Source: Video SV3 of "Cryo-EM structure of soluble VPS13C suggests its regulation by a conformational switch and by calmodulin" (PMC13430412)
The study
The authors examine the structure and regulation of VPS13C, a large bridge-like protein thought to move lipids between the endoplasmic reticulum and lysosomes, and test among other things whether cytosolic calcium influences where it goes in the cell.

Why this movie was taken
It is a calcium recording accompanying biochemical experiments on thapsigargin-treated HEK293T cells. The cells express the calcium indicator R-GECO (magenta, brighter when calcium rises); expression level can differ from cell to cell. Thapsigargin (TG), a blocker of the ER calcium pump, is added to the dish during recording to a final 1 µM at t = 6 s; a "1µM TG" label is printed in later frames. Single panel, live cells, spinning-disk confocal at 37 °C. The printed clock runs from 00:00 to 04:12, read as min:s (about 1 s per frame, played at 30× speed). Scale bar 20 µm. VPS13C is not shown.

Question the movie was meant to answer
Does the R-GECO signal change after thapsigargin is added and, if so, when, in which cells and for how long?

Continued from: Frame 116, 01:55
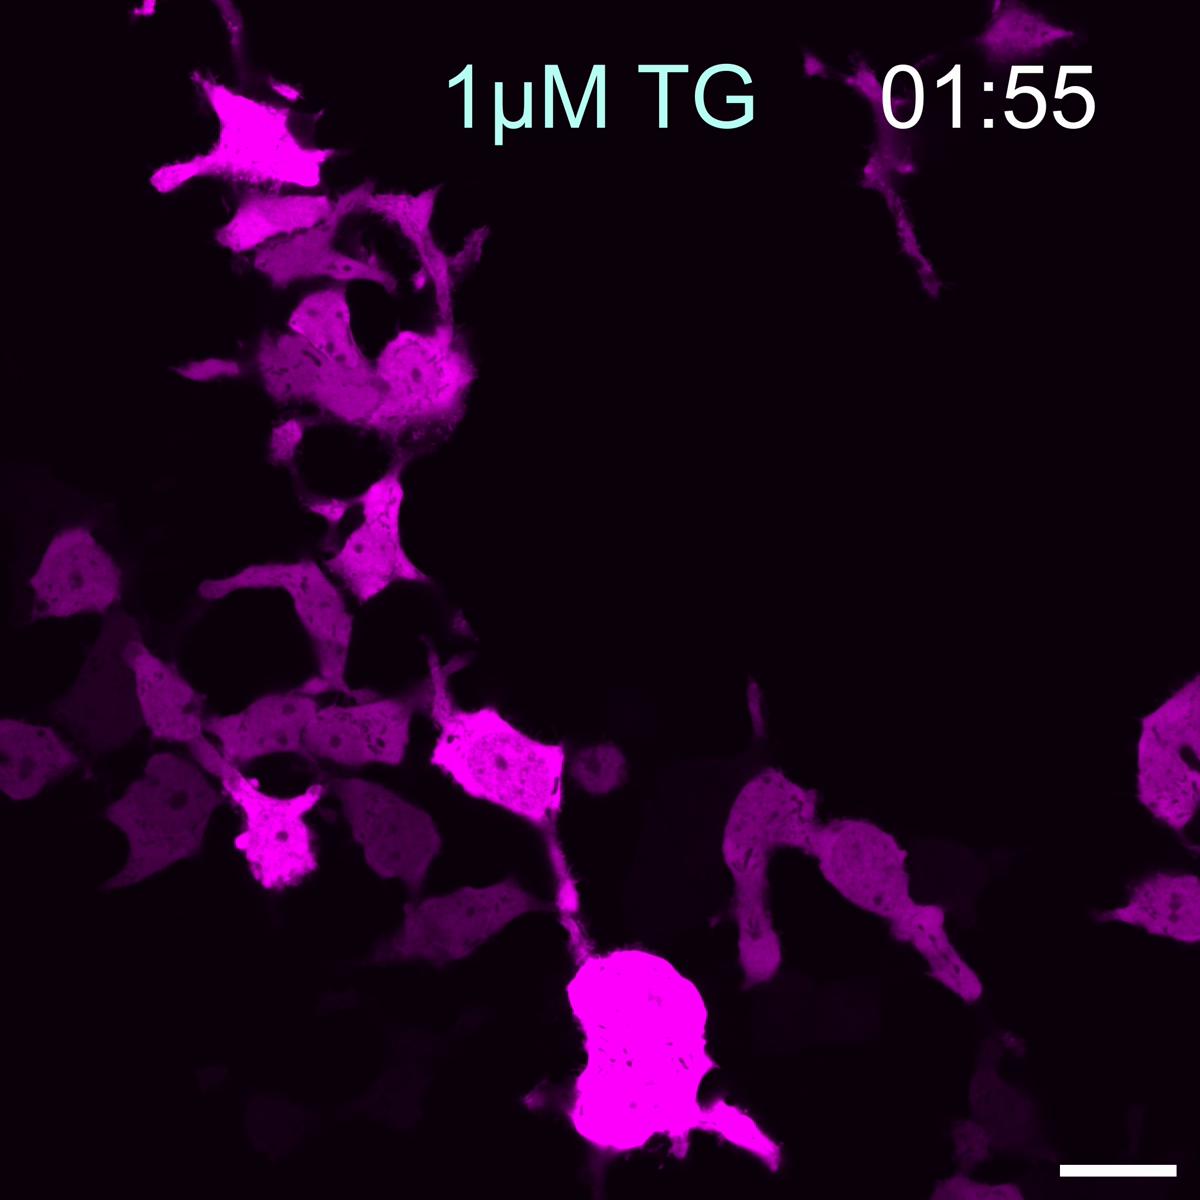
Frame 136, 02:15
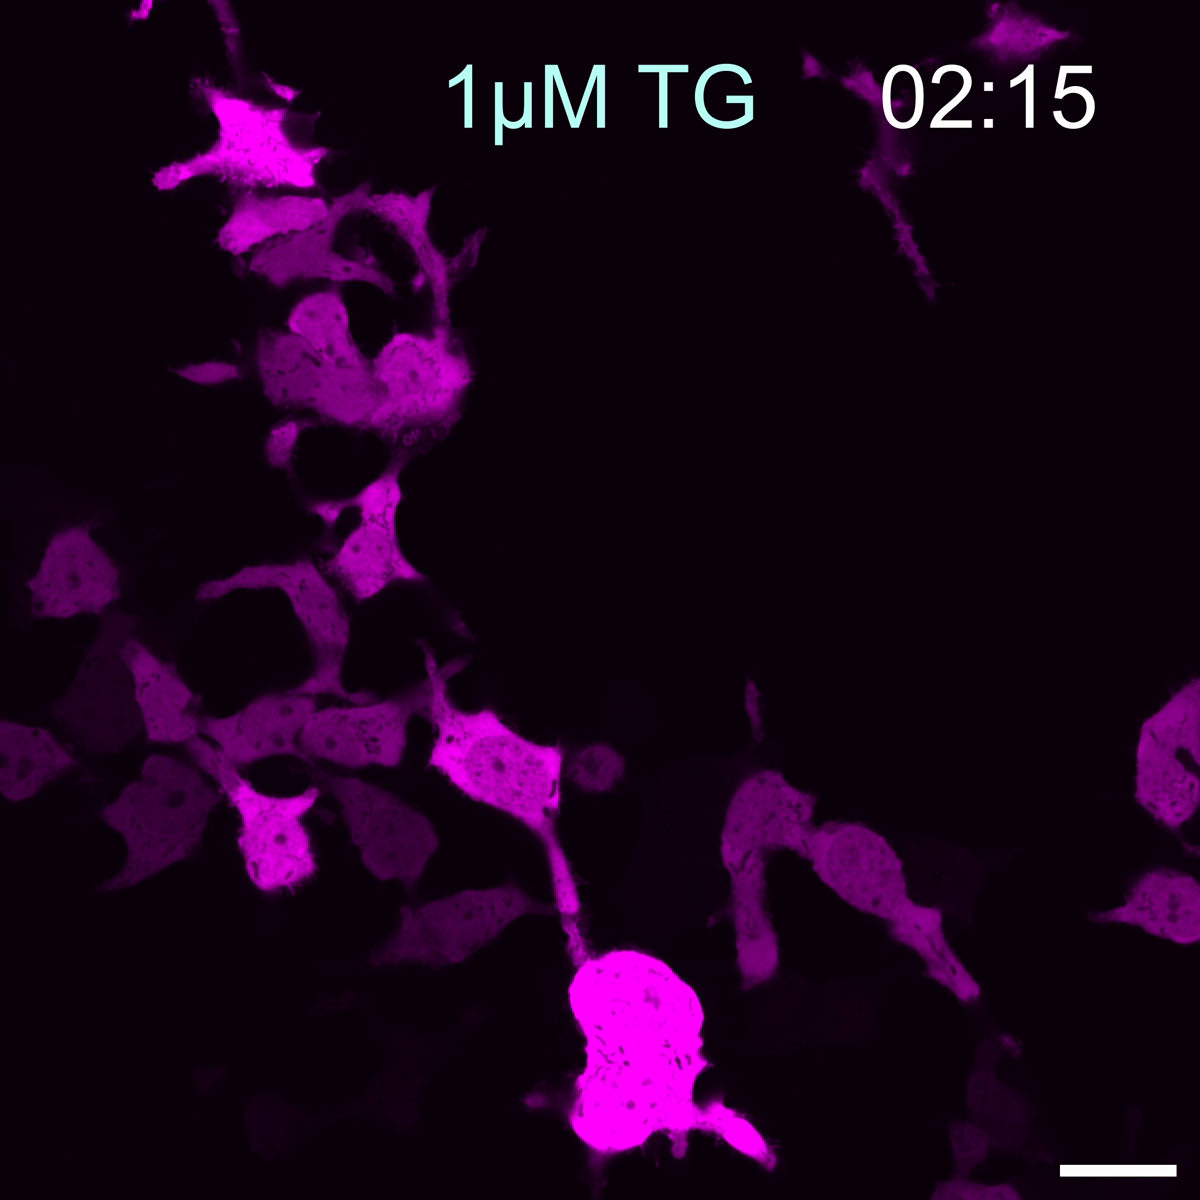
Nearly all cells are clearing calcium about 129 seconds after thapsigargin, and the topmost cell now joins the decline: its R-GECO signal slips below the display maximum and mottled texture returns across its body. The rectangular cell falls gradually, with the spot-bearing cell, triangular cell and right-hand cell of the upper cluster also dimming. The mid-bright lower cluster is down to about one and a half times its start. The rounded pair regains many short dark rods, probably mitochondria, so it too is probably turning over, though much of it remains clipped. The polygonal isolated cell is the last to load, now at about twice its start. No cell shows a second rise, so any Orai entry is not outpacing export.

The rectangular cell's nucleus reappears dimmer than its cytoplasm. Lagging nuclear calcium should leave the nucleus relatively brighter during a fall, so this favours indicator distribution, as suggested at 00:52.

The flank bump on the spot-bearing cell is gone, consistent with a retracting bleb or a shifted optical section.

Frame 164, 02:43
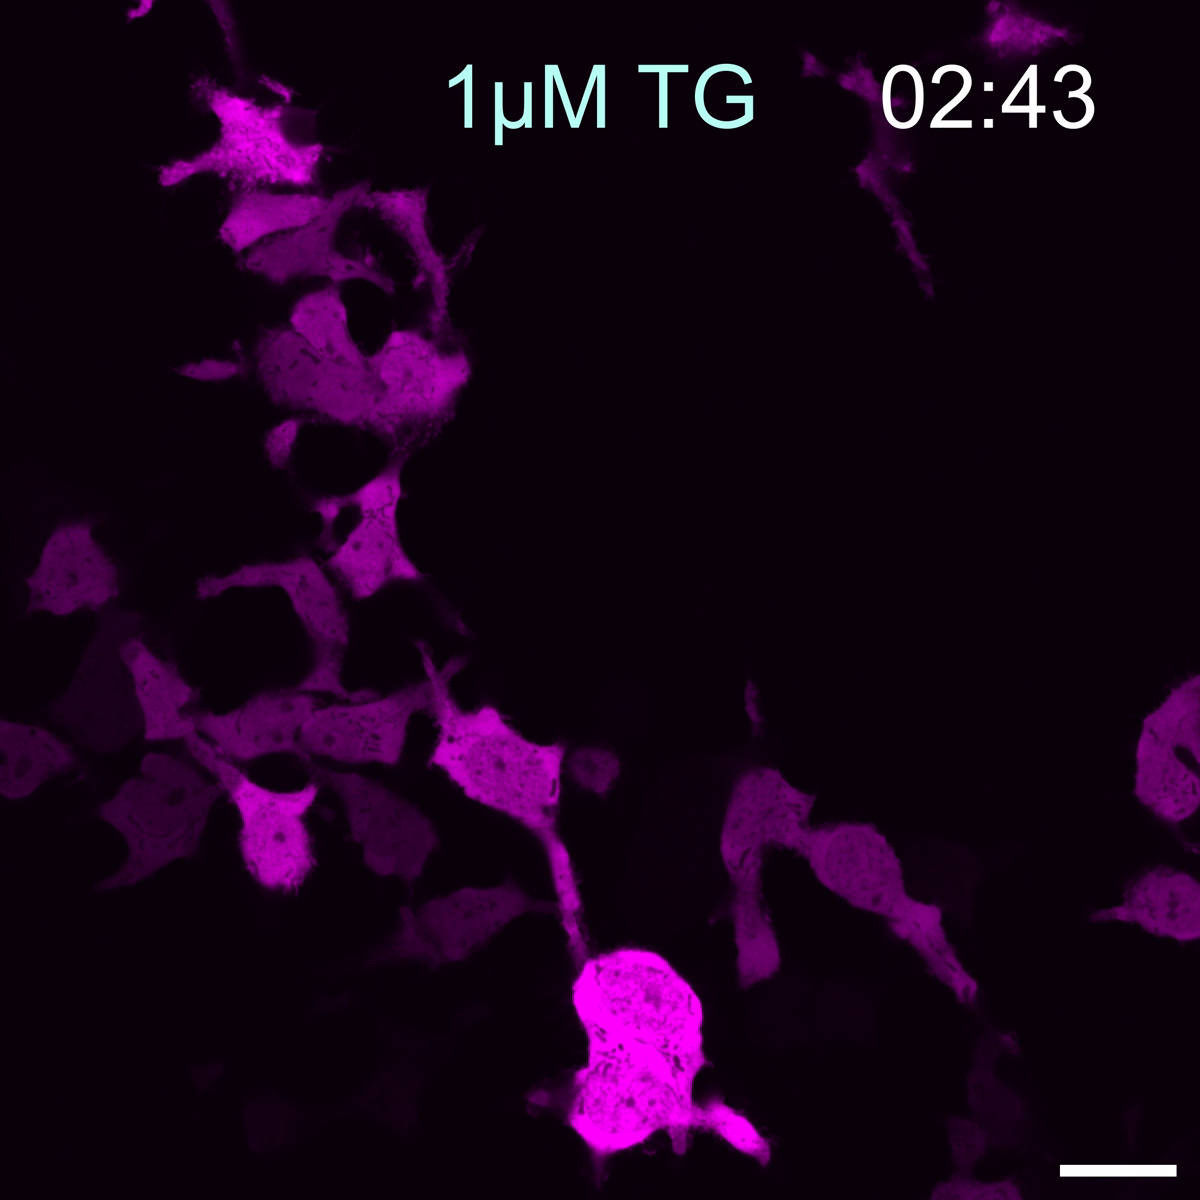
The last strongly loaded cells are now visibly clearing calcium, about 157 seconds after thapsigargin. The rounded pair, clipped since about 00:52, confirms the turnover suspected at 02:15: its nuclei emerge gradually as dimmer, mottled areas, and many more rod-like profiles, probably mitochondria, show in the cytoplasm. Its late reappearance need not mean a late peak, because high expression keeps R-GECO above the display maximum longer. Nuclei dimmer than cytoplasm during a fall again favour indicator distribution over nuclear lag. The polygonal isolated cell, the slowest to load, peaked at about 02:20 to 02:30 and is now falling too, so no first rise remains in progress.

The topmost, rectangular and spot-bearing cells keep falling smoothly, with no second rise, so export probably exceeds residual ER leak plus any Orai entry. That does not exclude Orai entry, which could be slowing the return.

The topmost and spot-bearing cells have fuzzier edges, so focus drift and perhaps bleaching may exaggerate the decline. The spot-bearing cell's rounder outline at this moment is therefore weak evidence for contraction.

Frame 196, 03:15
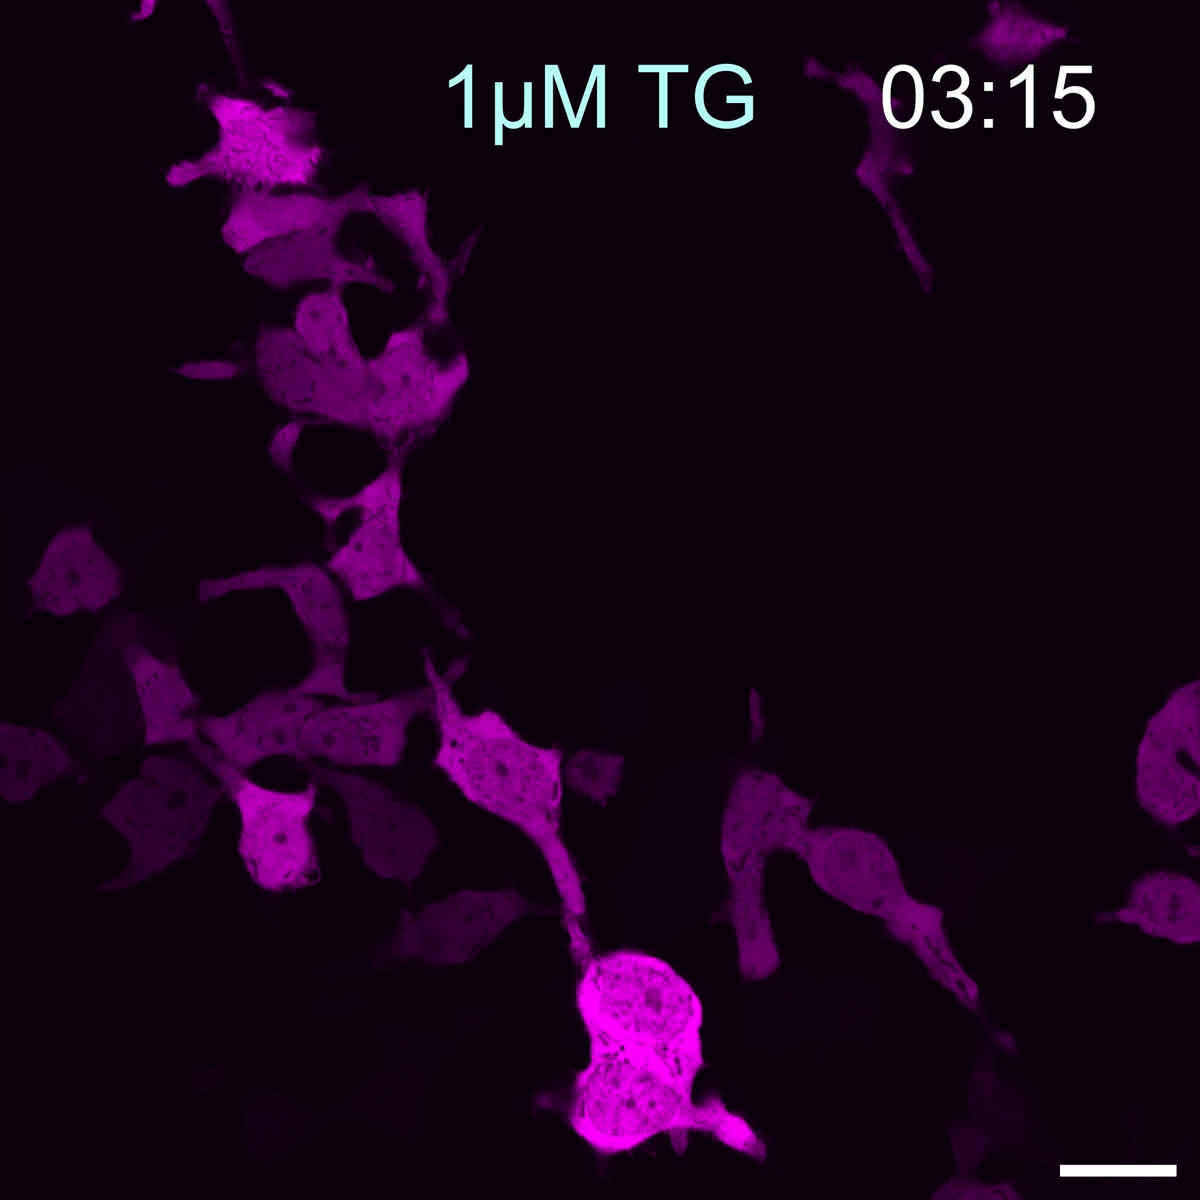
The cells are in a slow clearance tail about 189 seconds after thapsigargin, and the rounded pair now shows it best. There R-GECO keeps falling until both nuclei stand out as distinct, dimmer ovals with nucleoli inside, and only the edges and the cytoplasm between the nuclei still reach the display maximum. The nuclei have returned to about three-quarters of the cytoplasmic brightness, the same ratio as before the drug, so their contrast reflects fixed indicator distribution rather than a nuclear calcium difference.

The rectangular, topmost and spot-bearing cells lose a little more, and the forked pair and lower cluster, which cleared earlier, hardly change. Most cells now sit at about 1.3 to 1.6 times their starting signal. A slowing decline is expected as calcium falls, because plasma-membrane pumps work less hard and may be approaching balance with residual leak or Orai entry; bleaching could account for some of this small loss. No cell shows a second rise.

The spot-bearing cell's edge is crisper again, so its fuzzy outline at 02:43 was mostly focus. A tiny ring at its lower corner could be a small bleb or vacuole.

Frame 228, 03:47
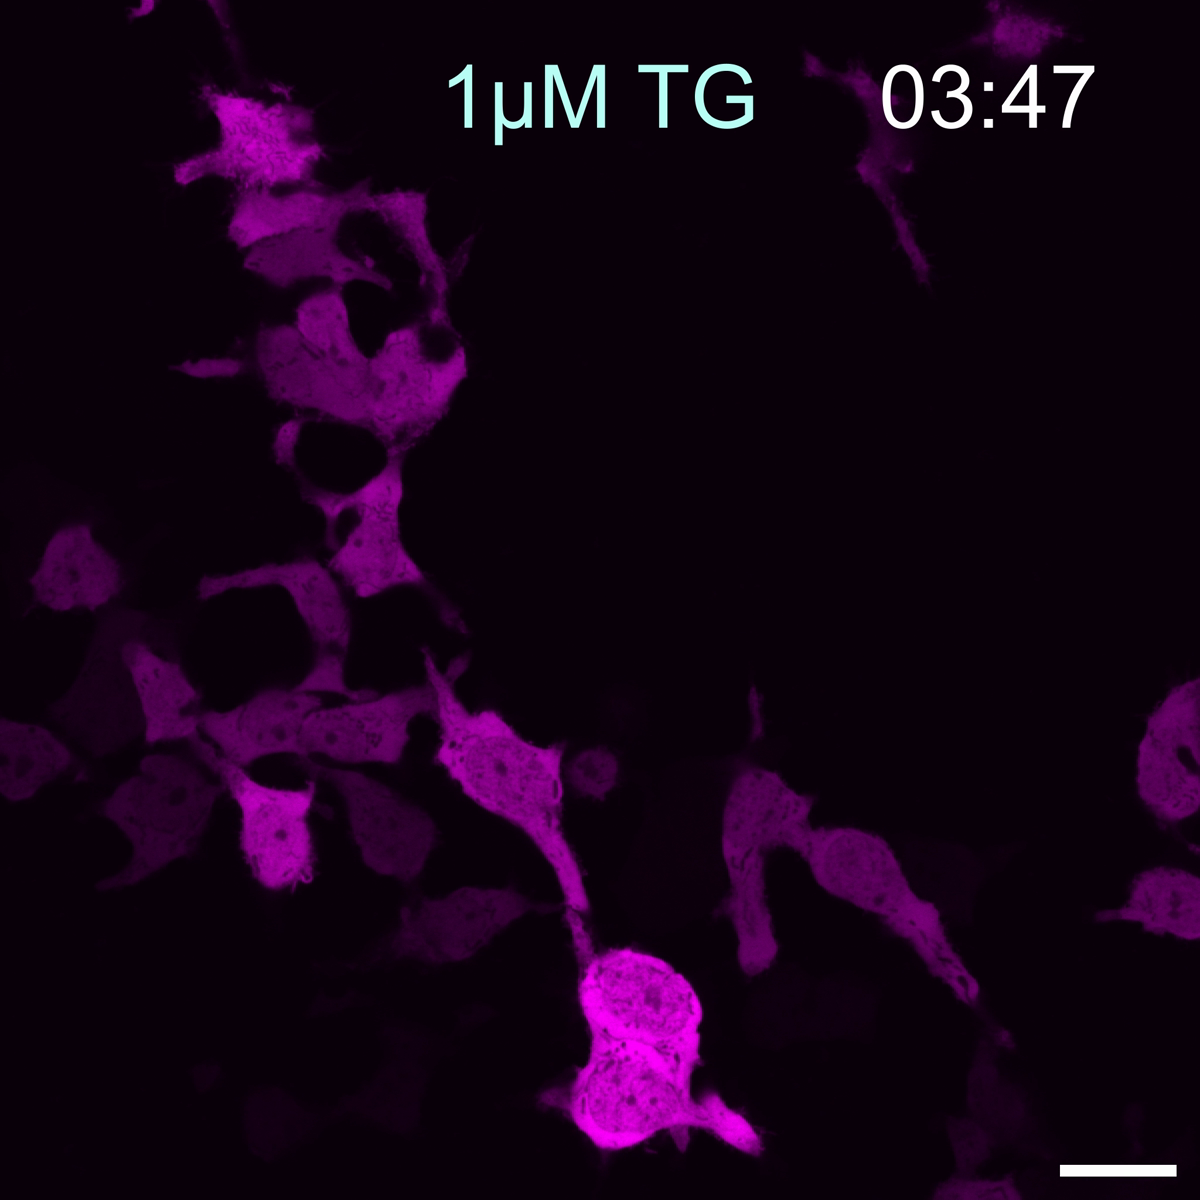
The cells are still in the slow clearance tail about 221 seconds after thapsigargin, with R-GECO drifting down over these 32 seconds and no second rise. The spot-bearing and triangular cells dim slightly. In the rounded pair the nuclei darken a little more and the cytoplasm has almost entirely come off the display maximum, so its recovery can now be read: it stands about 1.4 times its start, much like the other cells. Earlier responders such as the lower cluster hardly change, at about 1.2 to 1.4 times theirs. So small a loss suggests that export is close to balancing residual ER leak plus any Orai entry, though bleaching could account for some of it.

The faint small cell beside the rectangular cell changes from an angular to a round profile by about 03:31 and stays that way. It may be rounding up, but it had a similar round profile earlier, and a shifted optical section is equally likely because the topmost cell's texture blurs meanwhile. The ring at the spot-bearing cell's lower corner gives way to thin curled edges, which fits a small membrane ruffle or bleb better than a stable vacuole.

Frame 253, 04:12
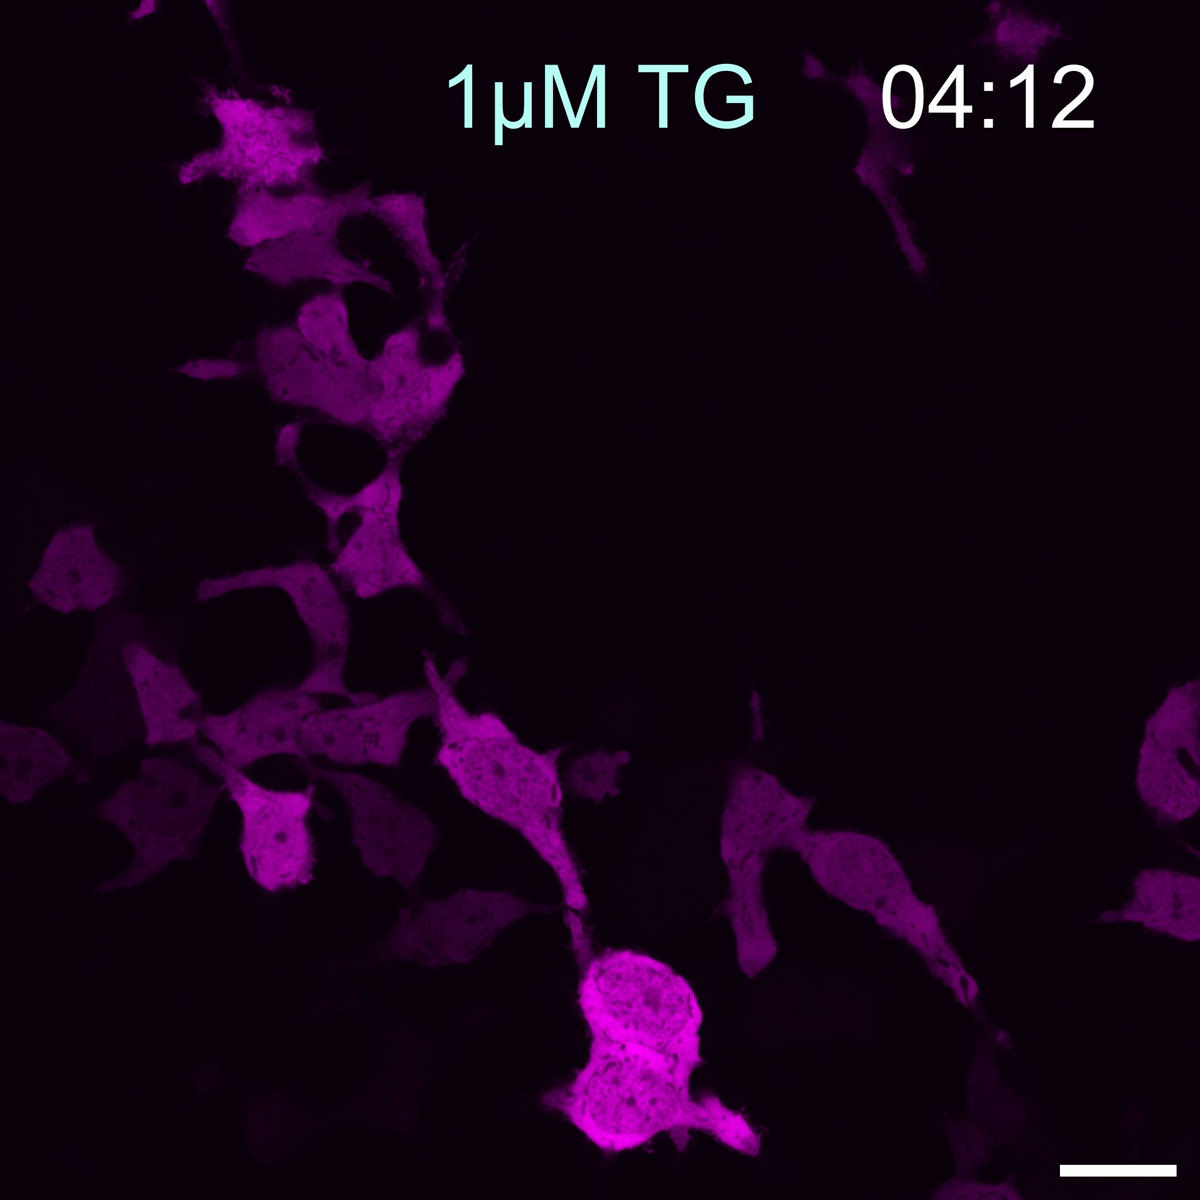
The cells are close to a steady state about 246 seconds after thapsigargin: R-GECO falls by only a few percent over these last 25 seconds, and no second rise appears. Most cells settle at about 1.2 to 1.4 times their own starting signal, and the rounded pair, no longer clipped, lies in the same range. Recovery is therefore substantial but incomplete, and plasma-membrane export probably now nearly balances residual ER leak plus any Orai entry.

The faint small cell beside the rectangular cell grows small projections from about 04:00 and is angular again by 04:12, so the rounding suggested at 03:47 was not lasting. Edge ruffling or slight focus drift fits better; the pair's nuclei also blur a little, and the forked pair's left process changes outline.

Overall, the movie shows a staggered calcium rise starting roughly 12 seconds after addition in the faintest cells, reaching two to five times the starting signal in the clearly visible cells, and followed by minutes of slow decline. This fits store leak after SERCA block, though Orai's share remains untested.

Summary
HEK293T cells keep cytosolic calcium low because SERCA returns leaked calcium to the ER while plasma-membrane pumps export it. Blocking SERCA with thapsigargin should leave the leak unopposed. R-GECO stayed steady until 00:06; the change at 00:07 was a focus shift. A gradual rise began at about 00:18 in the faintest cells, 12 s after addition, and at 00:20 to 00:31 in nearly all others. Cells rose at different times without a wave passing between them. The spot-bearing cell and its small neighbour gained most in absolute signal by 00:39, but mid-bright and faint cells rose more in proportion.

The faintest cells peaked first, one at about 00:35; the small leader turned near 00:56 and most others between 00:50 and 01:25. A polygonal isolated cell lagged, peaking near 02:25. The rounded pair emerged from clipping by 02:43, and the signal was nearly steady by 04:12. Export probably overtook leak plus any Orai entry.

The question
Yes for whether, when and where. R-GECO rises after thapsigargin in every clearly visible cell sampled, to two to five times its start (compare 00:00 with 00:34 and 01:02); the smallest values, in the brightest cells, are limited by clipping. Cells typically reach half of their rise at 00:35 to 00:48 and fall back to half at about 01:35 to 02:20.

Duration is a single transient of minutes. At 04:12 most cells, including the rounded pair, remain about 1.2 to 1.4 times their start. In other HEK-293 work, 1 µM thapsigargin transients returned to baseline in 350 to 550 s without external calcium and left long plateaus with it (PMC10083721), so this movie ends too early to judge Orai's share. Clipping hides true peaks in the brightest cells, and focus drift and possible bleaching distort the decline. Without a vehicle control, attributing the rise to SERCA block rests on timing and known pharmacology.

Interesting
1. Cells with less R-GECO at the start respond earlier, proportionally more, and recover sooner: starting signal correlates with half-rise time (rank correlation about 0.6 to 0.7, also without the brightest cells). Indicators buffer calcium in proportion to their concentration (PMC4235368), so R-GECO may be slowing the response it reports; differences in resting calcium or cell state could contribute. Moderate confidence in the pattern, low in the cause. Test with graded expression and a low-affinity indicator or dye.

2. The spot-bearing cell narrows and indents from about 01:05, then shows knobs at 01:31 to 01:55, while its neighbours keep their outlines; the rectangular cell becomes spindle-shaped, with a thicker process toward the rounded pair. Calcium-driven actomyosin contraction could do this, as linked to thapsigargin in breast cancer cells (PMC9913253). Low to moderate confidence, because of drift. Test with a membrane marker, volumetric imaging, BAPTA and blebbistatin.

3. The compact spot stays at the display maximum until the brightening cytosol hides it near 00:39, yet it has not returned by 04:12, although its cell is no longer clipped. An aggregate or R-GECO-containing organelle may have moved or dispersed while hidden. Moderate confidence that it left the plane, low for any cause. Test with z-stacks and a lysosome marker.

